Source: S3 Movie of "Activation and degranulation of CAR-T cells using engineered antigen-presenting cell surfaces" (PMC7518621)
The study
The authors print arrays of antibody dots on glass to stand in for a target cell, and compare how human non-transduced T cells, CD19 CAR-T cells and GD2 CAR-T cells respond to them. Most measurements are on fixed, stained cells; a few single cells are filmed live.

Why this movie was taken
It is the live calcium recording for a GD2 CAR-T cell (human T cell transduced with a second-generation GD2-specific CAR with a CD28 endodomain). Red: printed dots of 1A7, the anti-idiotype antibody that binds the GD2 CAR, pre-labelled with Alexa Fluor 568; the stamp had circular pillars 5 µm wide and 5 µm apart, and the surface was then coated with ICAM-1. Green: Fluo-4 AM, a calcium dye loaded into the cells, brighter when intracellular calcium rises. Single panel, confocal, 20x air objective. The printed clock runs from 0 to 245 s over 50 frames, about 5 s apart. Scale bar probably 20 µm (from the matching figure).

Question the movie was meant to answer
How do the cell's calcium signal and its movement behave over time on the 1A7 dots?

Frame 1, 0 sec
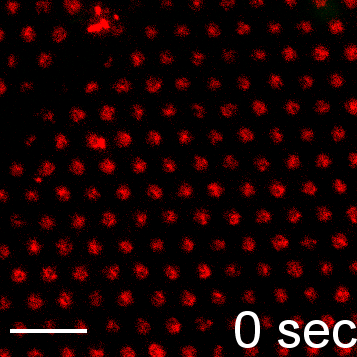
The system is a human T cell meeting an artificial target that splits recognition from adhesion. The 1A7 dots offer the GD2 CAR its ligand in islands smaller than a cell, while the ICAM-1 coating lets the integrin LFA-1 grip the surface so the cell can crawl. In T cells generally, receptor clustering leads Lck to phosphorylate the ITAMs of CD3ζ, and the CAR's signalling tail is expected to work the same way. ZAP-70 and LAT then activate PLCγ1, IP3 empties the ER calcium store, and STIM1 opens ORAI channels to sustain the rise. High calcium often also acts as a stop signal for migration. Fluo-4 reports that rise, so the recording can ask whether touching a dot triggers calcium, and whether the cell then halts or keeps moving.

At 0 s no signalling cell sits on most of the array: the 1A7 islands are regular, apart from a poorly printed patch and a few antibody clumps, and carry no Fluo-4 signal. The only candidate is a faint, diffuse Fluo-4 haze over dots at one edge of the field. It is probably a T cell at low, resting calcium, though a cell still settling above the focal plane would look equally dim. One frame cannot show whether its CAR has bound 1A7.

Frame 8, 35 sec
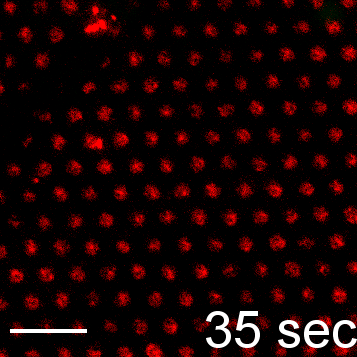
The first candidate T cell stays at low calcium for 35 s, while a second cell is probably just drifting in above the array. The first cell's Fluo-4 signal is faint but compact, about 7 µm across, with no spike in between. In T cells generally, calcium climbs within seconds to about a minute of effective receptor triggering. Its quiet probably means the CAR has not yet gathered enough 1A7 to drive PLCγ1 and open ORAI, if it touches a dot at all. Poor dye loading or a failing cell would look similar.

This cell edges about 2 µm between the neighbouring dots in the first 20 s, more than the small drift of the array, and then stays put. That could be a short crawl or a loosely held cell settling.

By 30-35 s a much fainter, wider disc with an arc of light around it enters beside the antibody clump. A blurred disc inside a ring is what a cell well above the focal plane produces, so its dimness says nothing about its calcium and it cannot yet be touching 1A7.

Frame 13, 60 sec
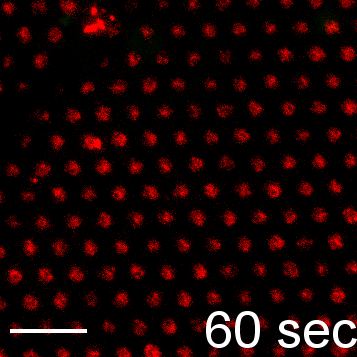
The second T cell drifts over the array and sinks toward it, still without contact that the movie can show. Between 45 and 60 s its Fluo-4 image moves roughly 8 µm past the antibody clump, well above the 10 µm per minute or so typical of T-cell crawling. The image is a disc wider than a T cell inside a ring some 40 µm across, and the disc narrows and brightens. A suspended cell coming closer to the focal plane explains all of this, so the brightening need not mean rising calcium. Without contact, the CAR cannot engage 1A7 and LFA-1 cannot grip ICAM-1.

A small, compact signal on the clump's other side shifts a few micrometres away from the clump. It is much smaller than a T cell and is probably a drifting fragment.

The first cell holds its place until 55 s. It then appears to step nearly 3 µm, in the same direction as the other signals in the same 5 s, while the dots stay still. Separate cells rarely move in unison, so this is better read as the start of a shift of the field than as crawling. It gives no evidence of CAR engagement or sustained ORAI entry.

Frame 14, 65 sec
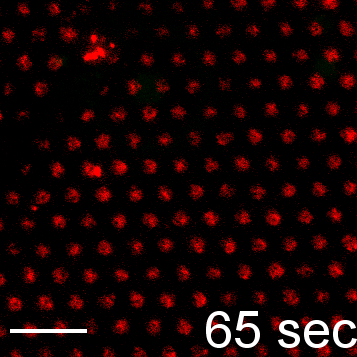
The sinking T cell comes closer to the surface while the whole field jumps, and no cell shows a convincing calcium response. The 1A7 dots and the antibody clump shift together by about 9 µm, so the sample or stage moved and exposed a new strip of the array. The disc of the sinking cell becomes smaller and about a third brighter at its centre, continuing the earlier trend. That is what approach to focus would produce, so it is not evidence of ORAI entry. The first cell does not brighten.

Relative to the dots, all three signals are displaced by roughly 5 µm more in the same general direction. Crawling cannot explain this, because T cells typically cover under 1 µm in 5 s and separate cells rarely step in unison. More probably Fluo-4 was recorded slightly after 1A7 while the field was moving, which also explains the shared step at 60 s. Loosely held cells carried by fluid are a weaker alternative. The sinking cell's image lies between two dots, but its position over the dots is unreliable in this frame and says little about CAR engagement.

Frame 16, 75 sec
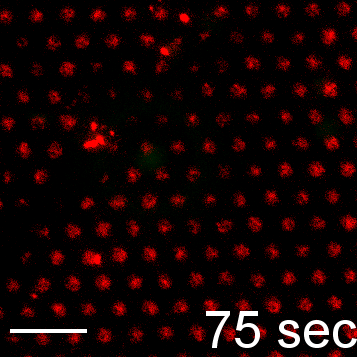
The sinking T cell keeps approaching the array, and its brighter Fluo-4 spot reflects that approach more securely than a calcium response. From 65 to 75 s the centre roughly doubles in brightness, while the surrounding ring contracts from about 19 to 17 µm in radius. Light gathering inward as a blurred image comes toward focus would do this. A calcium rise could be added to it, but a rise alone would not shrink the ring. Its spot now overlaps the edge of a 1A7 dot in the image, but the ring shows that the cell body is still above the dots, so the overlap is not contact.

The field moves another 28 µm or so and then stops. As it stops, the shared displacement of the signals disappears: they return about 5 µm by 70 s, and the first cell is back at its earlier place among the dots by 75 s. This confirms that the offset was a recording mismatch rather than crawling on ICAM-1. From 70 to 75 s the sinking cell advances about 2 µm. The small signal on the clump's other side stretches, moves several micrometres farther away and fades, as expected of a loose fragment rather than an attached cell.

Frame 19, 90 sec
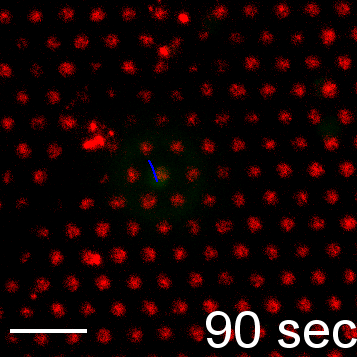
The T cell beside the antibody clump is still settling toward the array, drifting to a neighbouring 1A7 dot faster than it could usually crawl. From 80 to 90 s its centre advances a little over half a dot spacing, about 5-7 µm, while the array and the first cell hardly move. At roughly 30-40 µm per minute it is probably carried by fluid as it sinks. The ring around it contracts from about 15 to 12 µm in radius, a blur much too wide for a newly landed T cell.

A focus slip at 85 s separates the two cells. The dots lose more than half their brightness and the first cell dims with them, so that cell lies near the dot plane. The drifting cell barely dims, so it lies well above it.

By 90 s the blurred image of the drifting cell delivers about twice the light it gave at 80 s. Coming closer to focus can account for that, although a calcium rise before landing is not excluded. CAR binding is unlikely while the body is still above the dots, and there is no stop yet because the cell has not visibly attached.

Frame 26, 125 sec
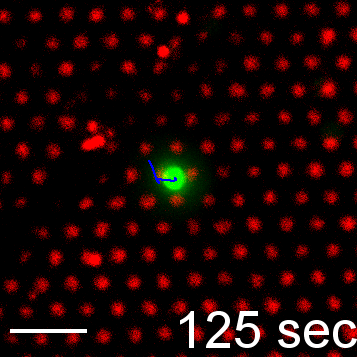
The CAR-T cell beside the clump lands among the 1A7 dots and proves to be strongly Fluo-4-bright, although the movie does not show when its calcium rose. Its wide blur collapses between 100 and 120 s into a round, saturated body about 8 µm across, a plausible T-cell size. The dots stay in steady focus, so the cell itself has come down. The brightening ends as the body sharpens, which suggests that landing explains much of it.

The blurred image already carried about a third of the landed cell's recorded light at 90 s and over two-thirds at 105 s, although blur and saturation distort that comparison. A cell above a confocal plane loses light rather than gaining it, so calcium may already have been raised before firm contact. CAR clustering on 1A7, with PLCγ1-driven store release and then ORAI entry, could have added to it during landing; the timing cannot separate the two.

Between 100 and 120 s the cell shifts half a dot spacing, about 5 µm, and ends between two dots, overlapping the edge of at least one. It moves under 1 µm in the next 5 s. That could begin a calcium-linked stop or simply be attachment through LFA-1 or the CAR. Its round outline shows no spreading.

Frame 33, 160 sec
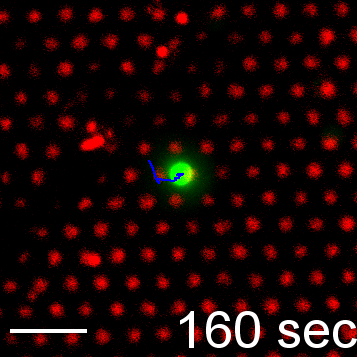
The T cell keeps its strong Fluo-4 signal while edging onto a neighbouring 1A7 dot, so bright Fluo-4 and slow movement coexist. The body stays saturated for all 35 s. The unsaturated glare just outside it settles slightly until about 135 s, as the last blur disappears, and is then almost flat. A large calcium oscillation would make that glare rise and fall, so the signal is a steady plateau, unless the dye itself is saturated. A plateau fits CAR signalling that keeps ORAI channels open. Calcium that was already high before contact would look the same, and 35 s alone cannot exclude lingering store release.

The cell moves about 2.5 µm relative to the array in small steps, roughly 4 µm per minute, almost leaving the dot it had overlapped on one side and overlapping the next on the other. That is far below its approach speed and within the T-cell crawling range. It may be creeping through LFA-1 on ICAM-1, or being drawn in as its CARs bind fresh 1A7; slight rolling is also possible. Slowing coincided with landing, so attachment alone could account for it without any calcium signal. The outline stays round, with no visible spreading or leading edge.

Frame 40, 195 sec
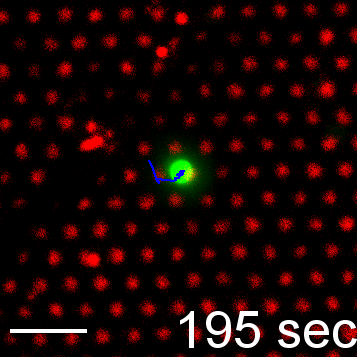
The CAR-T cell has now almost stopped at the edge of one 1A7 dot, with its Fluo-4 still high and steady. From 160 to 195 s it shifts less than about 1 µm relative to the array, most of it before 180 s, so the creep onto this dot has ended. The body has been saturated for over a minute since landing, and the unsaturated glare beside it stays within a few per cent. That favours continuing ORAI entry over a single burst of store release and argues against large oscillations.

High calcium followed by arrest fits a stop signal. In other work, human T cells crawling in ICAM-1 channels pause when calcium enters through Orai1 (PMC5747518), and T cells on arrays of activating spots within ICAM-1 halt when they reach a spot (PMC3954838). Those cells were crawling first, however, whereas this one arrived from above and crept only a few micrometres. CAR-1A7 bonds could equally tether it mechanically, and the movie cannot separate the two. The cell remains round, about 8 µm across, and only partly overlaps the dot, so there is no visible spreading or centring. The first cell stays dim, so the strong signal is still confined to one cell.

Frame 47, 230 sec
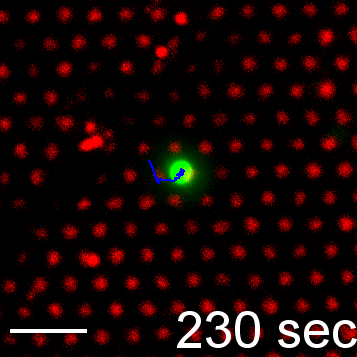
The CAR-T cell holds its arrest and its high Fluo-4, with no new phase of behaviour. From 195 to 230 s it stays within about 1 µm at the edge of the same 1A7 dot, and the body remains saturated. The unsaturated glare around it is nearly flat too. The arrest has now lasted about 70 s and the strong signal nearly two minutes since landing. This strengthens the case for continuing ORAI entry, since store release alone would probably have declined visibly by now. A small fall, or changes beyond the dye's own range, could still be missed.

The cell body keeps the same diameter and stays round and off-centre on the dot. In other work, T cells on uniformly stimulating surfaces often spread within a few minutes; here the small ligand island may limit that, or glare may hide a thin lamella. The first cell remains dim although it lies near the plane of the dots, where it dimmed with them when focus slipped at 85 s. Its weak Fluo-4 therefore cannot be blamed on height. It may have low calcium because too little 1A7 is engaged, but poor dye loading, a missing CAR or a dying cell would look the same.

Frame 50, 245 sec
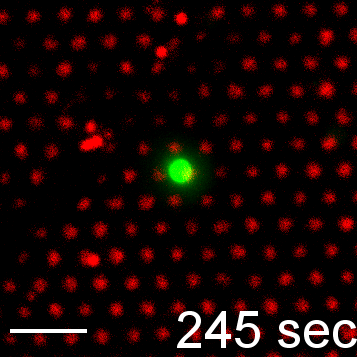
The CAR-T cell ends the recording still arrested at the edge of the same 1A7 dot, with its Fluo-4 still high. From 230 to 245 s it shifts by no more than about 0.5 µm relative to the array, and the body stays saturated. With the tracking line gone, the cell shows as a compact round disc about 8 µm across, with only one side over the dot and no visible spreading; the apparent brightening in this last frame comes from the missing line, not from calcium.

Overall, the cell drifts in blurred and above the dots, lands already strongly bright or becoming so, creeps a few micrometres, then holds almost still for about 85 s. Two minutes of steady signal fit CAR ligation keeping ORAI channels open, and the arrest fits a calcium stop signal, but attachment alone could also hold it. One cell, without a comparison on ICAM-1 alone, cannot show that 1A7 caused either response.

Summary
A GD2 CAR-T cell meets ligand on 1A7 dots and adhesion on ICAM-1. From other work, CAR clustering should drive PLCγ1, ER calcium release and then ORAI entry, and calcium entry through Orai1 can make crawling T cells pause (PMC5747518).

From 30-35 s a cell drifts in above the array, as a faint disc inside a wide ring of blur. The disc narrows and the ring shrinks steadily to about 95 s, while the cell travels roughly 20 µm in 50 s, too fast for typical crawling: it is sinking and drifting. A shift of the whole field at 60-75 s is stage movement. By 120 s the blur has collapsed to a round, saturated body about 8 µm across: the cell has landed. From 125 to 160 s it creeps about 2.5 µm onto the edge of a neighbouring dot. From 160 to 245 s it stays round and almost still there, with Fluo-4 on a steady plateau. This fits ORAI entry and a calcium-linked stop, but tethering could also hold it. Another small cell, near the plane of the dots throughout, stays dim.

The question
The movie answers this partly. The cell goes from drifting above the dots (45-95 s) to bright and slowly creeping (125-160 s), then bright and arrested (160-245 s; compare 90, 195 and 245 s). High Fluo-4 for about two minutes is clear, as is the final arrest at one 1A7 dot. The body is saturated, but the unsaturated glare beside it falls by less than a tenth from 135 s, so large oscillations or a large decline are unlikely.

The onset of the calcium rise is not shown. Brightening ends just as the body comes into focus, and the blurred cell already carried about a third of the landed cell's recorded light at 90 s, so calcium may have been raised before firm contact. In the companion CD19 CAR recording, by contrast, a cell already over the dots stays dim for about 40 s, about doubles by 50 s, fluctuates, and saturates late, near 165-170 s. Bright creeping for about 40 s shows that strong signal did not stop movement at once. One cell, without an ICAM-1-only surface or non-transduced cells on 1A7, cannot show that 1A7 caused either response.

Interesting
1. The cell stays bright while visibly overlapping only one side of a dot (195, 245 s). A small CAR contact may sustain calcium entry, or calcium may already have been high on arrival. Confidence is low, since the true contact is unseen. TIRF imaging of CAR and phospho-ZAP-70 on dots of graded size, with a ratiometric calcium reporter and an ORAI blocker, would test this.

2. The cell neither spreads nor centres on the dot during 85 s of arrest. Its ligand island may be too small to support a full synapse, or a stressed cell may be round, immobile and calcium-loaded. The round body of constant diameter is clear, but glare could hide a thin lamella. LifeAct imaging with a viability dye, compared with uniform 1A7, would separate these.

3. The bright cell creeps from one dot to the next before arresting. It may sample ligand until enough CARs bind; in other work, T cells crawling over arrays of activating spots within ICAM-1 halt on the spots (PMC3954838). Chance attachment is equally possible. Confidence is low from one track. Many tracks on 1A7, irrelevant-antibody and ICAM-1-only arrays, with calcium chelated by BAPTA, would test whether arrest favours dots and needs calcium.

